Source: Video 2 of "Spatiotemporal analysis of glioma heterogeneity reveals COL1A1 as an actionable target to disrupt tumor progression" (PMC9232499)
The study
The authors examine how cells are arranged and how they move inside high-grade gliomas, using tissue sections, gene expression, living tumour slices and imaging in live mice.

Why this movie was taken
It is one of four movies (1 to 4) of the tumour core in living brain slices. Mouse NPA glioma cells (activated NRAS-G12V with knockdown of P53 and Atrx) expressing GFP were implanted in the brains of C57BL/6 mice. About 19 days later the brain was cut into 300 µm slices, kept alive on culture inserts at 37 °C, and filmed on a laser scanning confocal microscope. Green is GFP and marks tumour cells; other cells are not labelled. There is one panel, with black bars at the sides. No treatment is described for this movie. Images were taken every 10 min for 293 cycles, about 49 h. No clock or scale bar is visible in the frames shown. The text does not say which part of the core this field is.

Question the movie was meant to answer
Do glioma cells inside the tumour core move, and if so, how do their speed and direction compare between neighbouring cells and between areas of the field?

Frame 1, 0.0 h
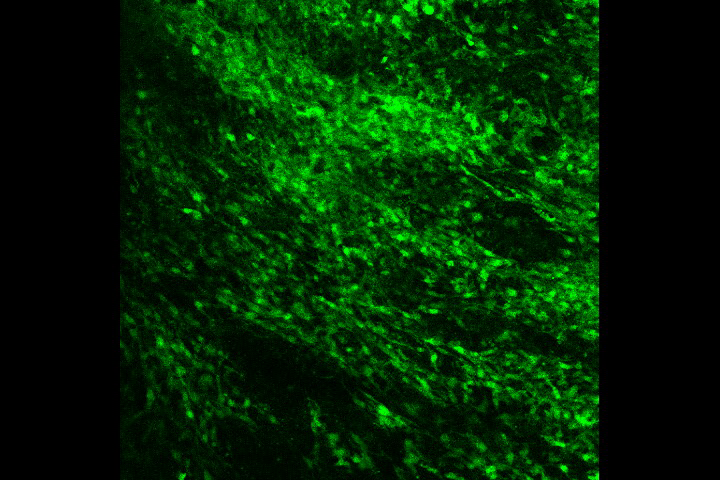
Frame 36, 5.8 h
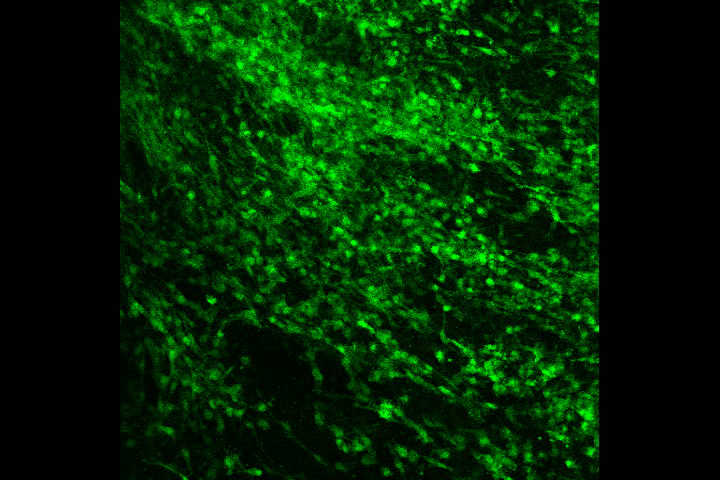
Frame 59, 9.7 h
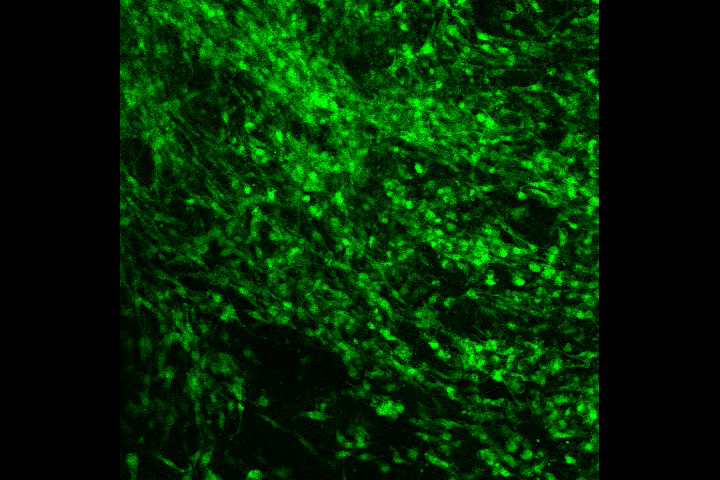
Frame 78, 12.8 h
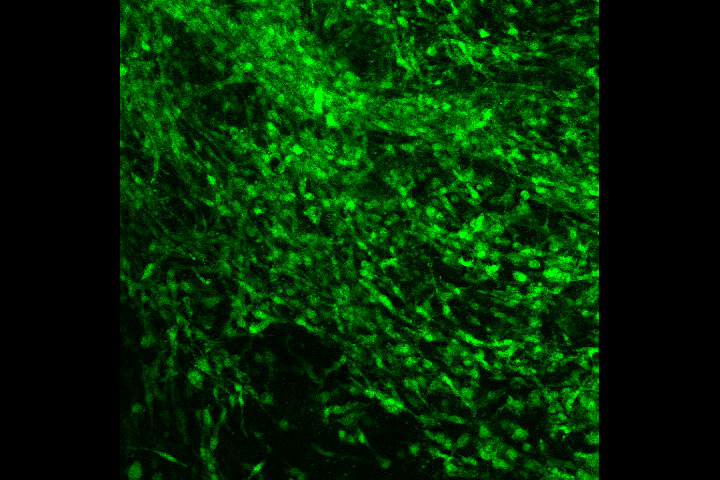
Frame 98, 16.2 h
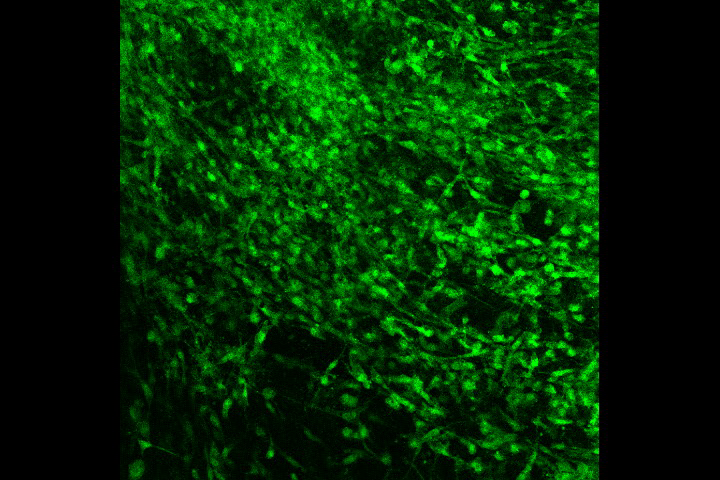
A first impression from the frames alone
A two-way stream whose dominant heading changes from outward to inward. Seen and measured in the notes: the faster bodies move mainly along the shared axis in both directions, about equally overall, but mostly outward before 13 h and mostly inward after 37 h. Known from other work: dense elongated cells can form two-way streams without a common heading. Inference: the axis may be set by shape and crowding, while the net heading is set by something slower, such as space opening elsewhere, a chemical gradient changing in the cultured slice, or closure of the right-hand GFP-poor area removing a sink. A slow change in net bias within a nematic stream is not explained by the background.

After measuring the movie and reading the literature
Half of tumour stream's heading switch is drift
In one living slice of mouse brain tumour, cells crawl both ways along a shared line for two days; about half of their apparent switch from outward to inward is the whole tissue shifting under the microscope, leaving a balanced stream with, at most, a small outward surplus in the first half day.

What cannot be tested here comes first. The slice has no unlabelled landmark and no nuclear label, and I tracked bright bodies automatically in one slice. No cause of a heading change was tested.

Cells in the right-hand stream move both ways along a line that hardly turns in 49 h. Fast bodies go each way in every epoch: outward 0.57, 0.53, 0.50, 0.47 of 205, 261, 232 and 149 tracks. Two-way streams are the source paper's own subject.

In raw coordinates the heading does change: 0.60 of 215 fast tracks are outward before 13 h and 0.36 of 165 after 37 h. Slow bodies shift too, from +0.91 to about -0.6 px/h along the axis. All four core movies slide right in the first three hours and their jitter correlates in all six pairs, which suggests a shared stage (inference). The late shift differs between slices, so it is bulk tissue movement of unknown origin.

How much does this explain? With tracks flipped at random and measured drift added back, the raw change should be 0.09-0.15; it is 0.23-0.25. Drift therefore explains about half, and falls short at p<0.05 in 10 of 12 settings. This goes against my first reading that drift explains most of it.

The remainder lies mainly early. At 3-13 h, when axial drift is small, 0.58-0.59 of 178-185 tracks are outward (p=0.008-0.029 at 6 px/h, 0.03-0.21 at 8 px/h). After 37 h it is 0.46-0.51 of 152-156, not different from balance. Corrected long tracks agree: 29:13 early, 13:17 late. Other measurements disagree: only 1 of 12 tests over the whole early epoch passes 0.05, the first three hours show no surplus after local correction, and kymograph energy shows no steady change but leans inward late. Whole-field correction leaves 0.43 late, so a slight inward lean is not excluded. Implanted movers show that the tracker can see a change. None of Movies 1, 3 and 4 repeats it consistently.

Figures 7, S16-S20 and S28 have no time axis for heading. S18 calls this zone a flock, with a velocity offset like my uncorrected one; bulk motion may contribute. The nearest later paper follows stream formation in culture by 6-h windows.

Verdict: two-way stream confirmed; switch to inward not supported; a small fading outward surplus in this slice remains open.

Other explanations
1. A real early outward surplus that fades to balance. FOR: 0.58-0.59 of 178-185 tracks at 3-13 h, p=0.008-0.029 at 6 px/h; 29:13 long tracks; drift-only simulation falls short. AGAINST: p=0.03-0.21 at 8 px/h; only 1 of 12 tests of the full early epoch below 0.05; 0-3 h shows none (0.44 of 35); kymograph energy does not show it; 0 of 3 other movies. About 35%.
2. A true switch to an inward heading. FOR: raw 0.36; late fractions below one half at 8 px/h (0.43-0.45) and with whole-field correction (0.43); late kymograph windows lean inward. AGAINST: corrected late fraction not different from one half (p=0.30-0.80); long tracks 13:17. About 10-15%. Gradient, space opening and gap closure as causes were not tested.
3. Slow collective tissue flow by the cells, removed by local subtraction. Cannot be excluded without a fixed landmark. It would be part of the bulk term above.
4. Tracking artefact. FOR: brightness rises 38.6 to 59.3; fewer fast tracks late. AGAINST: implanted movers recovered with about the right direction in both epochs.
5. A few cells carry it. 150-215 tracks per epoch at 6 px/h, but only 29-66 at 10 px/h, so the fastest class is thin.

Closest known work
Nearest: PMC11095212 (opened in part), same group and cells, headings in 6-h windows in culture, swarm to stream after 12 h with falling speed. Left as new: only a possible fading outward surplus within an existing stream in a slice.
PMC9232499 (source, opened): same movie and two-way streams; times pooled.
PMC7244185 (opened in part): elongated-cell model, streams and flocks; a stream may become a flock over long times; no alternating heading in passages read.
PMC11923915 (opened in part): neural progenitors move back and forth with reversals every 1-2 h while a ratchet shape imposes net flow.
PMC11355451 (opened in part): stage drift and jitter in multi-sample time-lapse must be removed before reading cell direction; same artefact, other cells.
PMC9120158, PMC12247727: abstract openings only.

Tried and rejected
Tried: four main drift corrections plus slow-body-only and wider-radius ones, five speed thresholds, straightness filter, six subregions, long tracks, kymograph energy, time reversal (rough: windows do not align), implanted movers, all four core movies, exclusion of the first 3 h, drift-only simulation with whole-track flips. Rejected: jumping frames, axis rotation, one-way tracker bias, and my own earlier reading that drift explains most of the raw change. Not done: manual tracking, border movies with a red reference, the authors' classifier.

